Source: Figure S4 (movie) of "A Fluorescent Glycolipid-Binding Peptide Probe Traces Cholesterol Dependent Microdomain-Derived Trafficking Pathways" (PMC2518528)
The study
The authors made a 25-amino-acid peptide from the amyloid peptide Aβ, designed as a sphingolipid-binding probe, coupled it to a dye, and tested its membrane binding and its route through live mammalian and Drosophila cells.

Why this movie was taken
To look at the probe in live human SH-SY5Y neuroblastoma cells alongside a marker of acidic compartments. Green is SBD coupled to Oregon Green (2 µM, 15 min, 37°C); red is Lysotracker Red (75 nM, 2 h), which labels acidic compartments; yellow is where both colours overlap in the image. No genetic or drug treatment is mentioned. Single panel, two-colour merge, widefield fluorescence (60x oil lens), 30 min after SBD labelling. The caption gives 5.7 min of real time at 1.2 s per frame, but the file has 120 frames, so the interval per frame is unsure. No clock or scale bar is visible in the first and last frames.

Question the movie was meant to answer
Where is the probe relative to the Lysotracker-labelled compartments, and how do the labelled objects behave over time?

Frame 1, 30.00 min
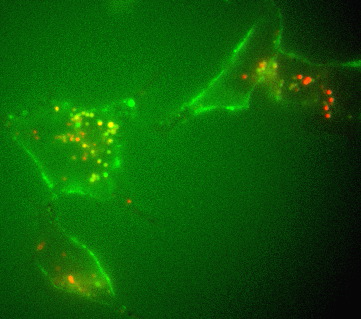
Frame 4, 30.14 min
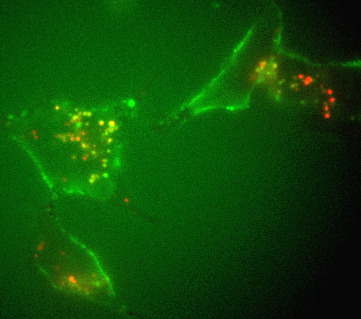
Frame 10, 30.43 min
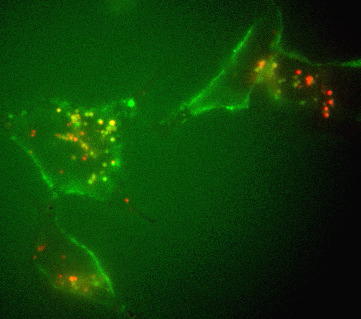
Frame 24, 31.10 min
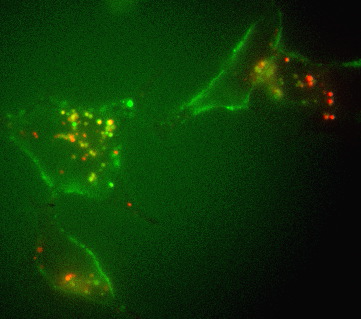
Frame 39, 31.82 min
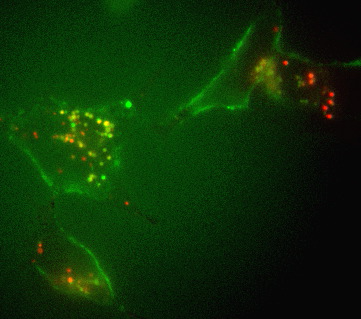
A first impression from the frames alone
SBD-channel signal holds or rises in acidic organelles while edge signal fades: LysoTracker photoconversion or real probe gain?. Seen: edge and cell-free SBD signal falls strongly, yet many Lysotracker-positive puncta stay bright in the SBD channel. The upper cell's doublet looks nearly pure Lysotracker at 30.0 min and visibly more mixed by about 33.9 min. Known: LysoTracker Red has been reported to convert under illumination into a green-emitting product, which would appear in the SBD channel exactly at acidic organelles. Inference: part of the persistent overlap may be photoproduct, or SBD may really accumulate, or Lysotracker may bleach faster than SBD. The overlap already present in frame 1 cannot be explained by light given during the movie, but pre-exposure while focusing could contribute. The notes left the uneven fading open and did not consider photoconversion.

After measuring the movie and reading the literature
Probe glow outlasts edges, mostly not dye conversion
In one movie of live nerve-like cells, green peptide probe in acidic organelles mostly kept its brightness above its surroundings while probe at cell edges lost about 40 percent, and organelles that began with almost only the red dye gained little green, so light-driven conversion of that dye is unlikely to be the main cause.

The deciding controls, Lysotracker-only and SBD-only cells, are not in this material, so the cause of what follows is untested. The movie shows SH-SY5Y cells carrying an Oregon Green sphingolipid-binding peptide (SBD) and Lysotracker Red.

The uneven fading is real in this one movie. The video format leaks red puncta into green, so I used colour differences that cancel this. Lysotracker-poor objects, mostly cell edges, keep a median 0.59 of their net green (n=31); Lysotracker-rich puncta keep 1.06 (n=20). Without saturated objects the values are 0.59 and 0.94; matched for brightness and background, 0.54 (n=21) and 0.94 (n=10). All three cells point the same way, but only the loaded cell has enough puncta to stand alone.

'Holds' is not 'rises'. Net green rises in 12 of 20 rich puncta, raw green in only 2 of 20. The doublet's net green doubles, yet its raw green goes 70, 56, 69 while its surroundings fall from 45 to 11. Its later raw rise comes with a red rise, as focus or overlap would give. Its colour had settled by about frame 60, before an SBD-positive cluster touched the larger member, so fusion is not needed.

Photoconversion predicts that organelles with red dye and little SBD should turn green. If the doublet's gain were photoproduct, seven left-field puncta should gain 5.7 to 13.3 units; all seven fall short. Seven that start almost red-only go from 4.5 to 6.5 while red falls from 87 to 67. Gain follows neither initial red nor red loss. Against this, several gain a little and three of four right-hand puncta gain 5 to 13 units, so a small contribution, or conversion before recording, stays possible.

The best reading, about 65%, is slower loss of pre-existing SBD in endolysosomes, unmasked by falling haze. Two results weaken it: the four round Lysotracker-poor objects are mixed (0.30, 0.74, 0.78, and 1.17 saturated), and in the fly movie only 2 of 6 SBD puncta hold. Acidity, organelle type and edge loss therefore cannot be separated.

The paper reports the overlap, unquantified, and Fig 7G shows it with split channels; I found no bleaching or conversion control in what I read. Lysotracker Red conversion is a known pitfall. The result is mostly ordinary.

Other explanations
(a) Lysotracker Red photoconversion: about 10% as main cause. Against: scaling the doublet's gain by red exposure predicts +5.7 to +13.3 in seven left-field puncta; observed +3.2, -0.9, +2.4, +1.3, -3.5, +2.7, -7.4, so 7 of 7 fall short. Gain follows neither initial red (rho 0.01) nor red loss (rho -0.20) in 34 tracks. For: 4 of those 7 rise slightly by more than twice their frame-based error ((64,178), (37,138), (40,247) clearly so: 3 of 7; (68,124) is +1.3, se 0.9), and three right-hand puncta gain +5.2, +13.4 and +9.3 of 19, 21 and 17 predicted, while a fourth loses 6.6. Late values at the far right are clipped at zero. A small contribution and pre-exposure before frame 1 remain open. The test assumes equal light and equal yield.
(b) Real SBD gain by delivery or fusion: about 10% at the doublet. For: an SBD-positive cluster is near it from frame 1 and touches the larger member in frames 84-108. Against: the green/red ratio had plateaued by about frame 60, before that contact, and raw green is flat overall. No fusion event is resolved.
(c) Lysotracker loss alone: about 3%. Median red retention in mixed puncta is 0.89; doublet red recovers.
(d) Display, codec or timing artefact: about 12% as whole cause. Leak was corrected; noise stops rising above mean about 50, so contrast on bright background may be compressed. Against: the brightness- and background-matched comparison still separates the groups. A fast red punctum shows its green beside it in frame 98, as channels taken one after the other would give, so green in moving puncta can be underestimated; this weakens test (a) for moving ones, not for the nearly still (84,158) and (129,201).

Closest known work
Nearest, opened by keyword: PMC8246296, blue-conversion of organic dyes including Lysotracker Red, seen after deliberate 561 nm bleaching. Same: the proposed artefact. Differs: here puncta starting almost red-only gain little green. PMC9618187 (opened by keyword): lists Lysotracker Red photoconversion as a colocalisation pitfall, citing Freundt et al. 2007 Cell Res, which was not found in the searches and not read. PMC11543600 (opened by keyword): photoblueing of dyes. PMC2518528 (source, opened): SBD in Lysotracker compartments, no retention kinetics. PMC3520979 (opened by keyword): SBD variants on membranes; nothing found on lysosomal retention. PMC4661814 (search only): SBD simulations. Left as new: only the measured edge-versus-organelle difference in this movie, and a negative check for conversion.

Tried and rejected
Raw G at red puncta as an SBD measure: rejected because luma leaks into G and B. Net green alone as proof of gain: rejected because raw green rises in only 2 of 20. Gain proportional to red exposure or red loss: not found. Lysotracker-negative round puncta as control: only 4, mixed. s005 as SBD-only control: 2 of 6 hold, 4 of 6 fall; different cells, microscope and dose. Fusion at the doublet: contact seen, fusion not resolved. Far-right puncta: clipped at zero late. Frame interval uncertain, so no rates per second; light dose and elapsed time cannot be separated.

